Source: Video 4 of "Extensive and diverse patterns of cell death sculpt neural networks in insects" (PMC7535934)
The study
The authors examine programmed cell death of neurons during insect development. In Drosophila they block death in the median neuroblast lineage and ask what becomes of neurons that would normally die.

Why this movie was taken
It is a subregion analysis of calcium signals across the width of one primary neurite bundle in the ventral nerve cord. The animal is an intact, tethered adult H99/XR38 fly (deficient for proapoptotic genes), free to walk or rest on a spherical treadmill. TDC2-GAL4 (octopaminergic neurons) drives tdTomato (red, anatomical reference) and GCaMP6s (cyan, calcium reporter). Right: two-photon horizontal section of the prothoracic (T1) region, with five small coloured regions of interest (ROIs) across the thicker branch of the bifurcation, chosen as most likely to contain neurites of rescued neurons alongside wild-type ones. Left: %ΔR/R (GCaMP6s/tdTomato ratio) for ROI#0–4, in matching colours, against time, about 214 to 247 s. No scale bar is visible. Behaviour is not shown in the frames seen.

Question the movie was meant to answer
How does the calcium signal behave over time in each subregion across the bundle?

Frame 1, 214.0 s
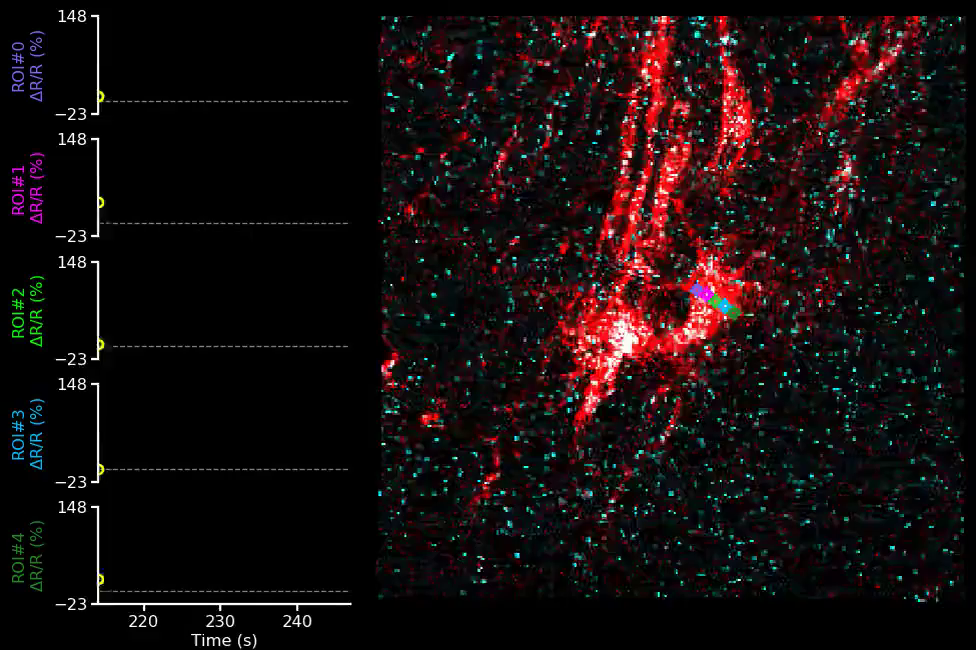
These octopaminergic neurons come from the median neuroblast lineage of the fly's ventral nerve cord. In other work, such neurons send a bundled primary neurite from midline cell bodies, which bifurcates into branches on both sides; many are efferents that release octopamine to tune muscle as behaviour changes. Normally, one set of the lineage's postmitotic daughters dies. The H99/XR38 combination lacks or reduces proapoptotic gene function, so cells that should have died can survive, and here they probably share the thicker branch with wild-type neurites.

Spikes open voltage-gated calcium channels, and GCaMP6s brightens as calcium enters; dividing by tdTomato corrects for much of the movement in a behaving animal. The five regions ask whether neurites across the bundle are active, and whether together or separately, though each region may mix several neurites.

At the start, tdTomato outlines the curved bifurcation and the longitudinal tracts, and the bundle shows no strong calcium rise. ROI#2 and #3 sit near baseline and ROI#0 slightly above it, while ROI#1 is about 35–40% up and ROI#4 about 20%. These differences could be residual calcium from earlier firing or noise from so few pixels; a single time point cannot separate them, or identify the rescued cells.

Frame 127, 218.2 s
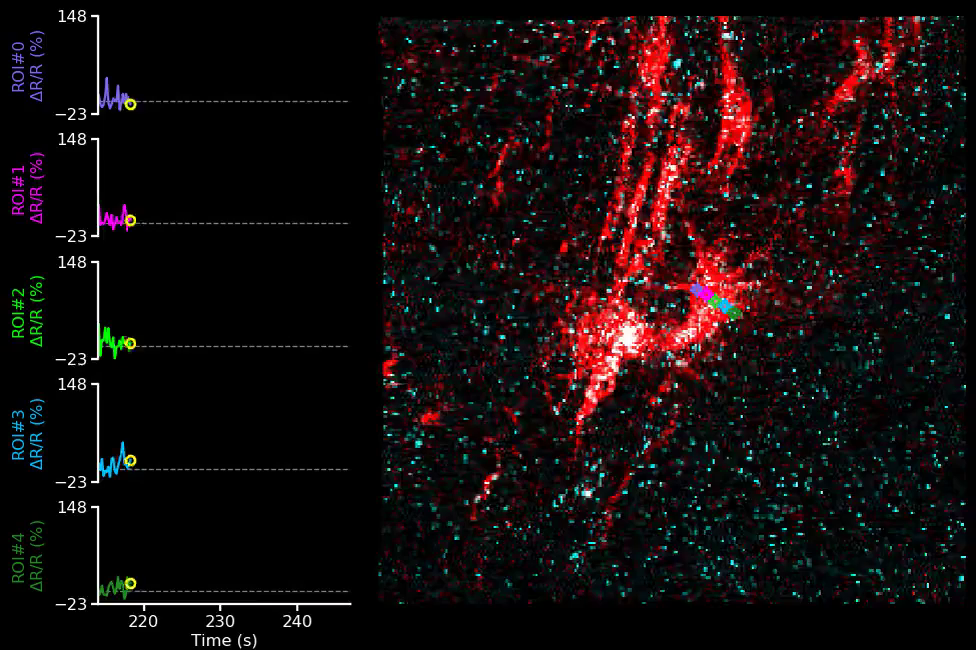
The bundle stays at rest: no subregion shows a sustained calcium rise over these four seconds, so there is no sign of a strong burst of firing in the octopaminergic neurites. All five ratios jitter around baseline, with short peaks of about 40% in ROI#0 near 215 s and slightly more in ROI#3 near 217 s. The peaks do not line up across the bundle and collapse within a fraction of a second. GCaMP6s usually releases calcium more slowly than that, so most are probably noise from few, dim pixels, though isolated spikes in single neurites cannot be excluded.

The early elevation in ROI#1 was gone by 214.7 s, which makes noise likelier than the residual calcium suggested earlier. A fine side neurite comes into view around 217 s and fades again, so the tissue is probably shifting slightly through the focal plane, which the tdTomato ratio cannot fully correct. This quiet stretch gives a baseline for judging any later response.

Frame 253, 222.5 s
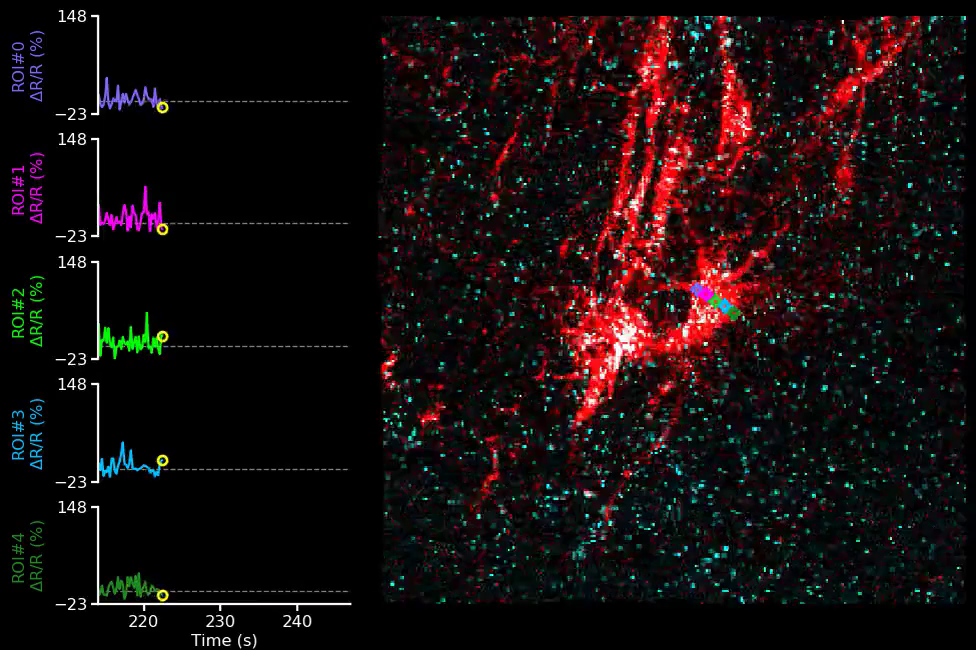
The octopaminergic bundle is still essentially at rest, with no subregion holding a calcium rise. The one possible exception is near 220.3 s, when ROI#1 and then ROI#2 spike to about 60% and ROI#0 to about 25%, while ROI#3 and #4 stay low. These are the tallest peaks so far, and the first to fall close together in neighbouring regions, as a brief firing event in neurites on one side of the bundle might do. However, ROI#2 is still low when ROI#1 is already up, and both are back near baseline by 221.0 s. That is fast for GCaMP6s, so noise or slight tissue movement remains the likelier cause.

The fine side neurite leaving the bundle is clear again by 222.5 s, supporting small shifts in the imaged plane. The interval ends with the five ratios scattered on both sides of baseline, so rescued and wild-type neurites cannot yet be told apart by their activity.

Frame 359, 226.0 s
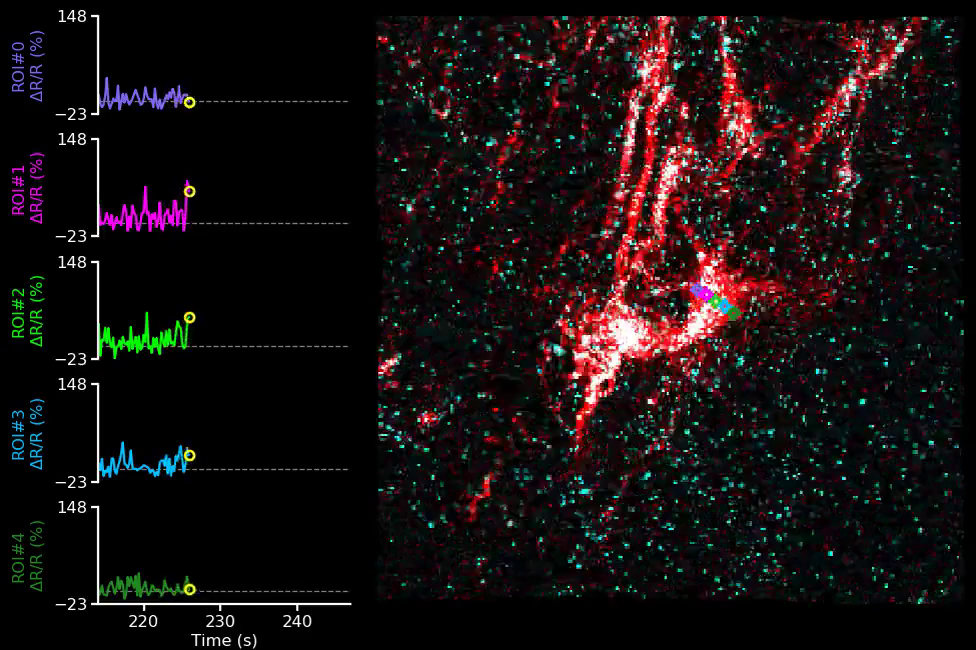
The octopaminergic neurons begin the first real calcium rise of this movie, probably because many of them start firing together. Until 225.3 s the labelled field as a whole is at rest. ROI#1, #2 and #3 climb to about 40% at different moments between 224.1 and 224.9 s, but all are back at baseline by 225.3 s, and the midline junction and tracts do not rise with them, so this is noise or at most a local event. From about 225.5 s GCaMP6s brightens against tdTomato along the bifurcation, the midline junction and the longitudinal tracts, and about 0.2 s later along the lateral branch. By 226.0 s it is far above rest in all of them, which pixel noise would not do.

Across the bundle the onset is uneven. ROI#1 jumps to about 70% and stands near 55%, ROI#2 reaches about 50% and ROI#3 about 25%, while the edge regions ROI#0 and #4 end at baseline. The central neurites may be recruited first or more strongly, or the edges may hold too little neurite to report it.

The tdTomato pattern barely changes while calcium starts to rise. Only at about 226.0 s does the side neurite fade and the tissue begin to shift, perhaps as the fly moves. Displacement therefore cannot have caused the onset, although it could distort the local differences that follow.

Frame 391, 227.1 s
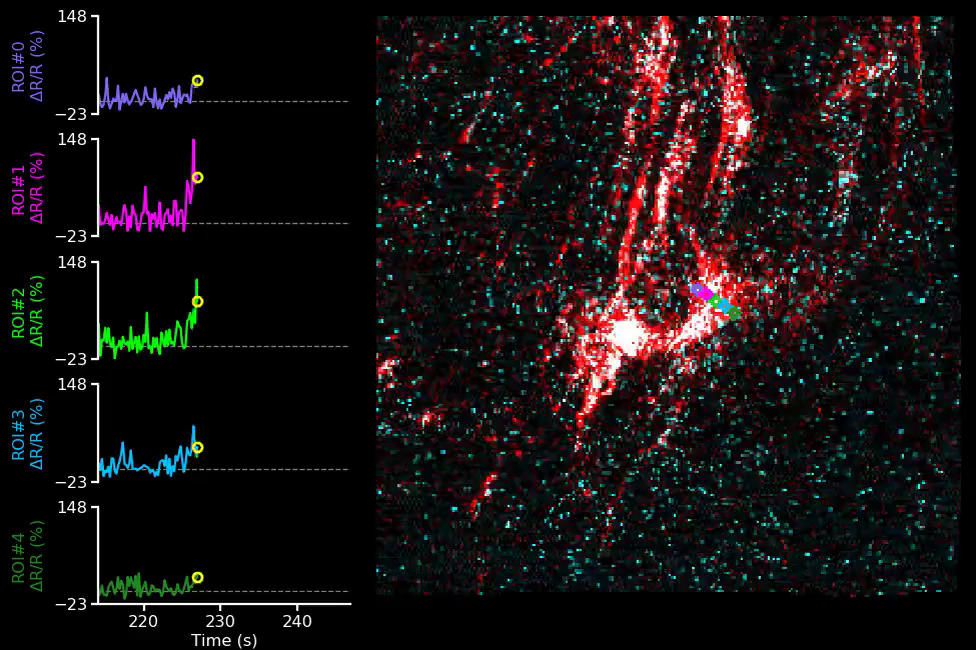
The calcium rise persists and spreads across the bundle, so it now looks like real firing in the octopaminergic neurites rather than another brief fluctuation. ROI#1, #2 and #3 have stayed above baseline since 226.0 s and step up further from about 226.5 s. ROI#1 peaks near 148% and settles around 80%, ROI#3 peaks near 75% and falls to about 40%, and ROI#2 peaks last, near 115% just before 227.1 s. The sharp tips are too brief for GCaMP6s and are probably noise on a slower rise, driven by calcium entering faster than neurites clear it.

The edges now join in: ROI#0 holds about 30–40%, so that edge does contain responsive neurite, while ROI#4 reaches only about 25%, within its earlier jitter. The graded sizes could reflect different neurites or different signal quality. The tracts and lateral branch also shift abruptly after 226.0 s, so the fly may have started moving, and displacement could add to the differences.

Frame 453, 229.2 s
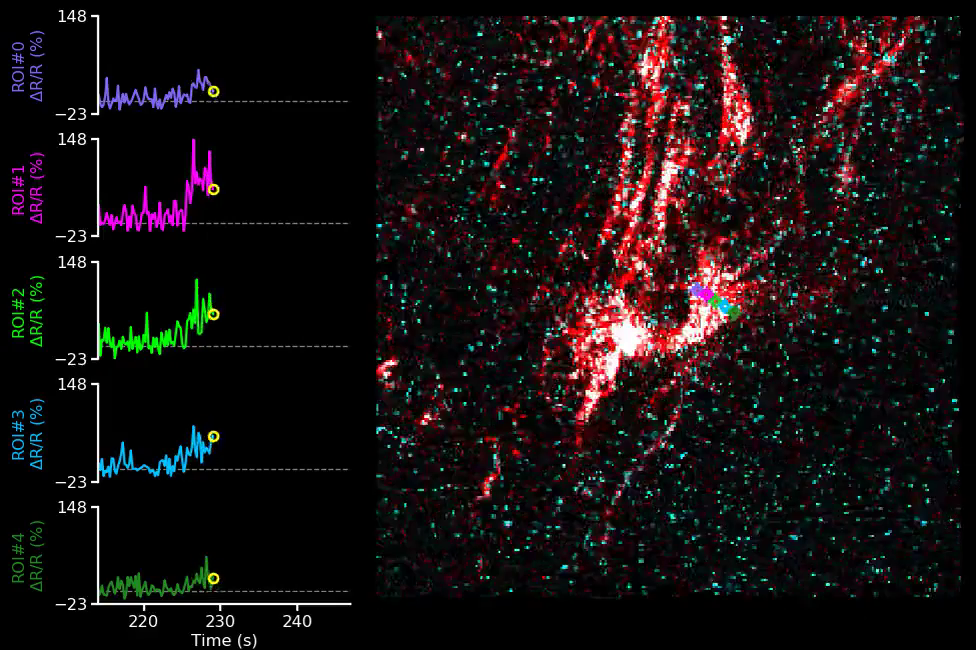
The octopaminergic neurites hold their calcium rise as a plateau, so the neurons are probably still firing, with calcium entry roughly balancing clearance. Outside the measured regions too, GCaMP6s relative to tdTomato stays at roughly double its resting level along the midline junction, tracts and lateral branch. ROI#1 mostly stays between 50 and 100%, with a brief peak near 125% around 228.7 s, and ends near 60%. ROI#2 drops to about 20% near 227.3 s but is back near 75% by 227.8 s, too fast a swing for GCaMP6s and so probably noise. ROI#3 dips below 20% around 227.6 s and recovers to nearly 60%.

The edges take part more weakly. ROI#0 reaches its highest value, about 55%, near 227.2 s and then drifts down to about 17%. ROI#4 averages about 20% with one peak near 55%, against about 5% at rest, so this edge also responds.

The whole width seems to share one episode, strongest in the centre. The fall in ROI#0 is not matched in the tracts, so it could be a local easing or noise. The side neurite, clear during the earlier rest, returns by 229.2 s while the central ratios remain high, so a shifted focal plane alone is unlikely to explain the rise.

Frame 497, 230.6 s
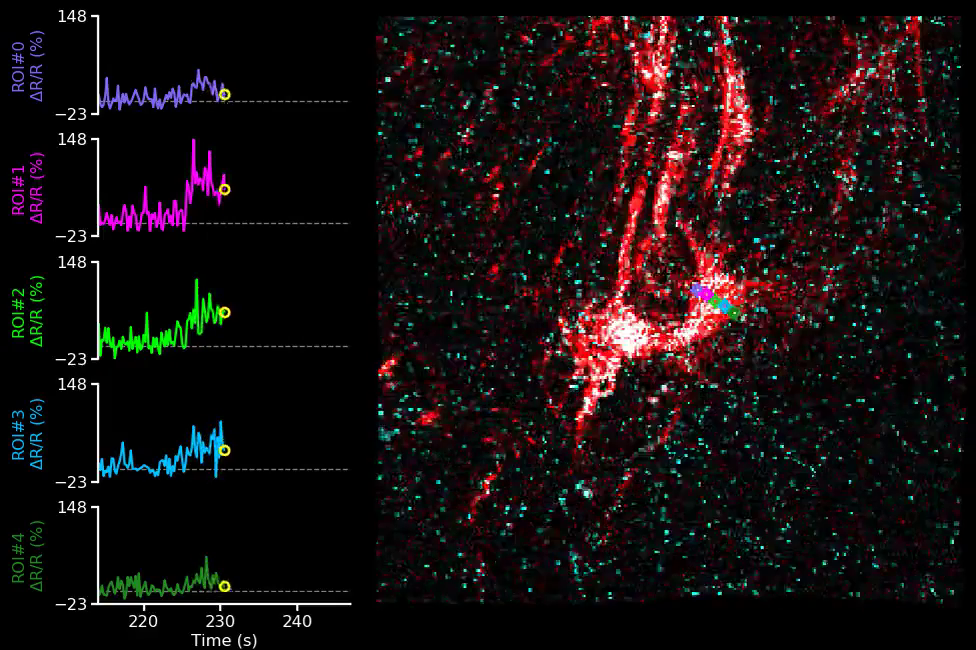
The octopaminergic neurites begin to lose calcium across the labelled field, so firing probably continues but at a lower level than at the start of the episode. From about 229.6 s GCaMP6s relative to tdTomato steps down along the tracts, the lateral branch and the bifurcation; the tracts lose roughly half of their rise by the end of the interval, while the midline junction holds more of its signal. In the bundle, ROI#1 eases to about 35% near 230 s, recovers briefly to about 85% and ends near 60%, without returning to its earlier tallest peaks. ROI#2 dips to about 40% and also ends near 60%. ROI#0 nears baseline around 229.7 s, rebounds to about 30% and ends near 10%, much like ROI#4; on average both edges remain only slightly above rest.

ROI#3 plunges below baseline near 229.5 s, then reaches about 80–85% within a second. GCaMP6s cannot clear that fast, so the plunge is probably noise or movement. The tissue is still shifting: the side neurite fades as another fine process, running from the top of the bundle toward the longitudinal tracts, comes into view. Some of the fall, and the differences between centre and edge, may therefore reflect which neurites are sampled.

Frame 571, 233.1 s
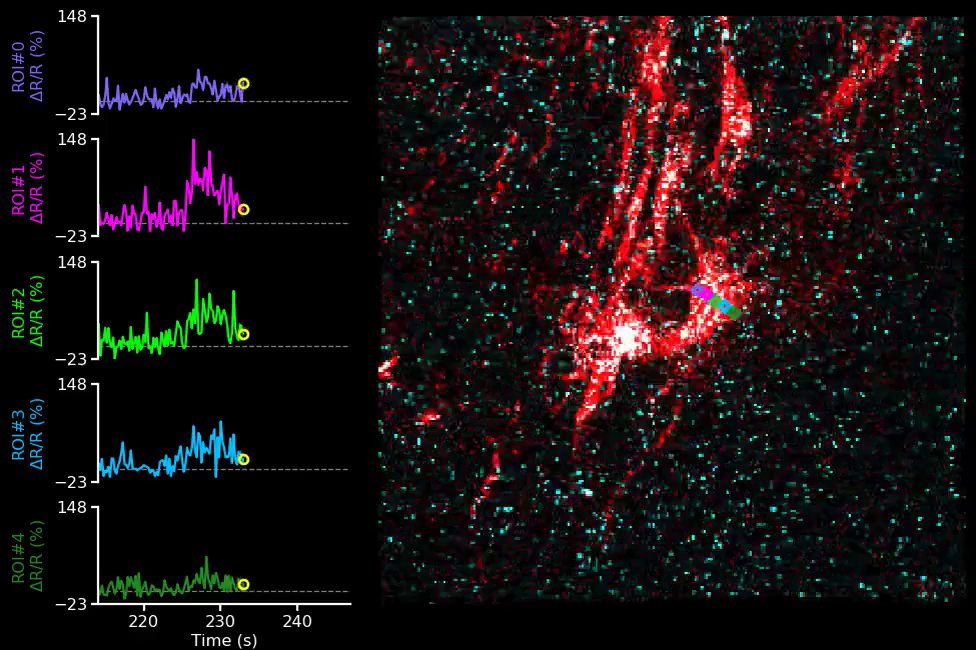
The calcium episode is winding down in the centre of the bundle: the octopaminergic neurites are probably firing less, so pumps and buffers now clear calcium faster than it enters. ROI#1, #2 and #3, which formed the plateau, end near 25%, 20% and 20%, and their low points now reach or approach baseline. The decline is ragged. ROI#1 drops to baseline just after 230.6 s, returns to about 80% near 231.5 s and falls again, while ROI#2 jumps to nearly 100% around 231.7 s and is back near 20% by 232.3 s. GCaMP6s cannot follow such swings, so the falling average means more than any peak.

The edges show no matching decline: ROI#4 stays near baseline, and ROI#0 jitters between about 0 and 30%, ending at the top of that range. A fine process beside ROI#0 is sharper at 233.1 s, so shifting tissue still limits comparison. The shared central decline gives no sign that rescued neurites behave differently from wild-type ones.

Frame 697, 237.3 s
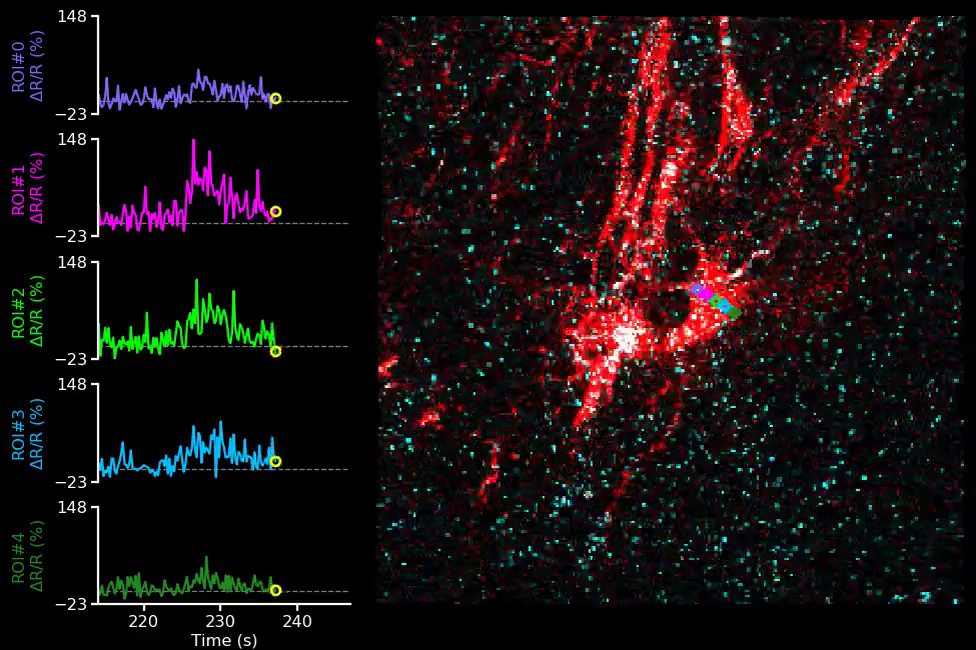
The octopaminergic neurites come back close to rest in two stages: a weak signal persists until about 236 s and then drops, so the firing episode that began near 226 s has probably ended after about ten seconds. From 233 to 236 s GCaMP6s relative to tdTomato stays about a quarter above rest along the midline junction and tracts and somewhat more along the bifurcation, while ROI#1 averages about 30%, ROI#0, #2 and #3 about 15% and ROI#4 about 9%. Near 236.1 s it falls within about half a second in all these places together, as a shared drop in firing would produce. ROI#0 has slipped below baseline by 236.6 s, so that edge shares the end of the episode.

The return is not quite complete in the centre, where ROI#1, #2 and #3 still average about 10–20%. ROI#1 spikes to about 90% near 235 s, ROI#0 to about 40% near 235.4 s and ROI#3 to about 50% near 236.9 s, but each collapses too fast to show renewed firing. In another recording from this study, the signal in such a bundle fell to baseline within about two seconds of the fly stopping walking, so the much longer fall here probably reflects tapering firing.

The side neurite is sharp again at 237.3 s, as during the earlier rest, so the tissue has probably settled back. No subregion stays strongly active on its own, so nothing here separates rescued from wild-type neurites.

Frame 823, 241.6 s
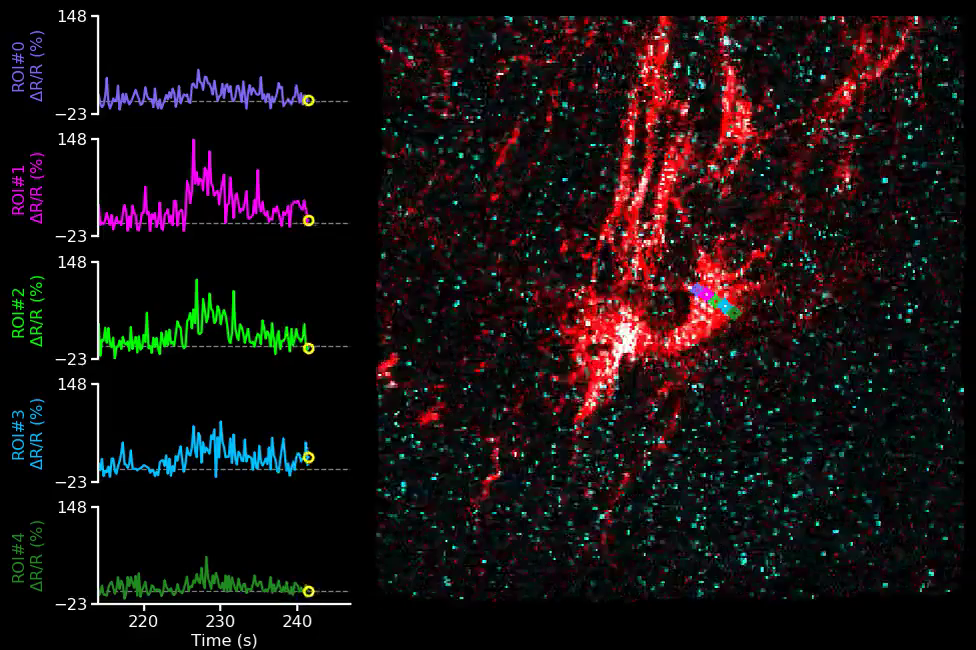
The octopaminergic neurites show a weak second calcium rise, lasting from about 239.2 to 240.9 s, so some of the neurons probably fire briefly again. In the bundle it is clearest in ROI#1, which holds about 30–40% from roughly 239.5 to 240.9 s before dropping to about 5%. It is not confined to that region: GCaMP6s relative to tdTomato also rises by about 15–20% along the midline junction, the tracts and the lateral branch, and returns to rest by about 241 s. The tdTomato pattern changes little meanwhile, so displacement is an unlikely cause. The rise is less than a fifth of the main episode, which may mean fewer active neurons or slower firing.

The other subregions add little. ROI#2 mostly jitters above baseline over the same period but ends just below it, and ROI#3 averages about 20% around 240.5 s. ROI#3 also peaks near 55% around 238.3 s and drops below baseline by 239.2 s, with no matching rise elsewhere, so that peak is probably noise. ROI#0 and #4 stay near baseline.

The side neurite is dimmer by 241.6 s, so small tissue shifts continue. As in the main episode, the bundle shares its activity with other labelled neurites, which gives no sign of a separate response by rescued cells.

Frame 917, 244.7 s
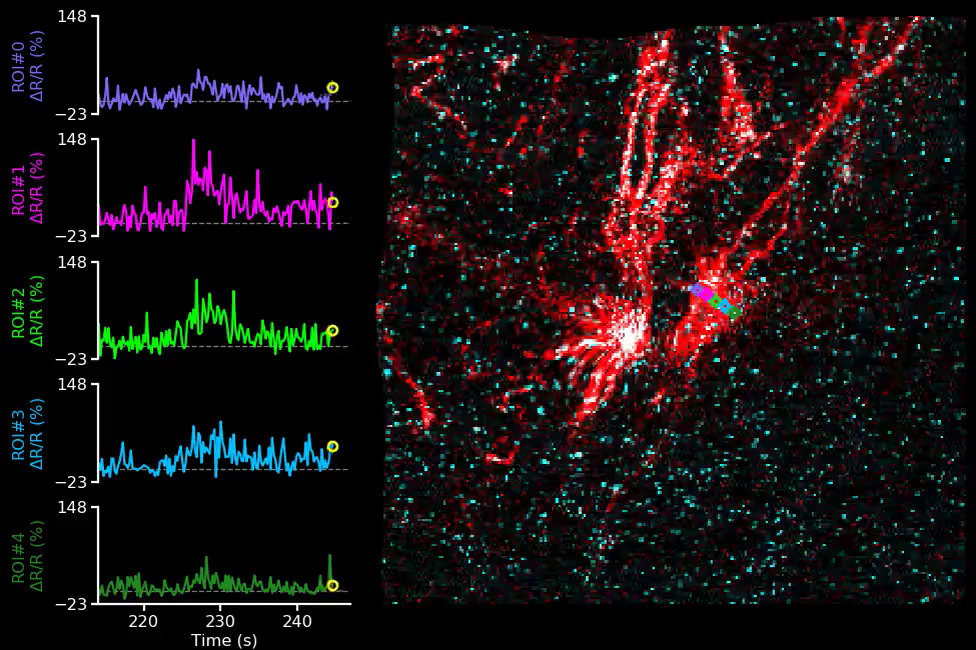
The octopaminergic neurites stay near rest until about 243.3 s, when a weak calcium rise begins, and only at the very end does the tissue move sharply. GCaMP6s relative to tdTomato climbs by roughly a fifth along the tracts and lateral branch from then on, while tdTomato still shows the same structures, so a few neurons may be firing before any displacement. In the bundle the evidence is thinner: ROI#1 sits at about 30–40% around 242 s, peaks briefly near 65% at 243.2 s and holds about 25–45% until 244.1 s, but falls below baseline by about 244.5 s, too fast for GCaMP6s. ROI#4 peaks near 60% at the same moment, just before the shift, and drops to 10%, so this is probably noise.

By 244.7 s the curved link from the midline to the thicker branch has dropped out of view, while the side neurites extend sharply toward the lateral branch and fine processes radiate from the midline. This is the largest shift so far, probably because the fly moved. ROI#0 to #3 now read about 25–40%. New firing is possible, but the regions now probably sample different neurites, so a persistent signal is needed to decide.

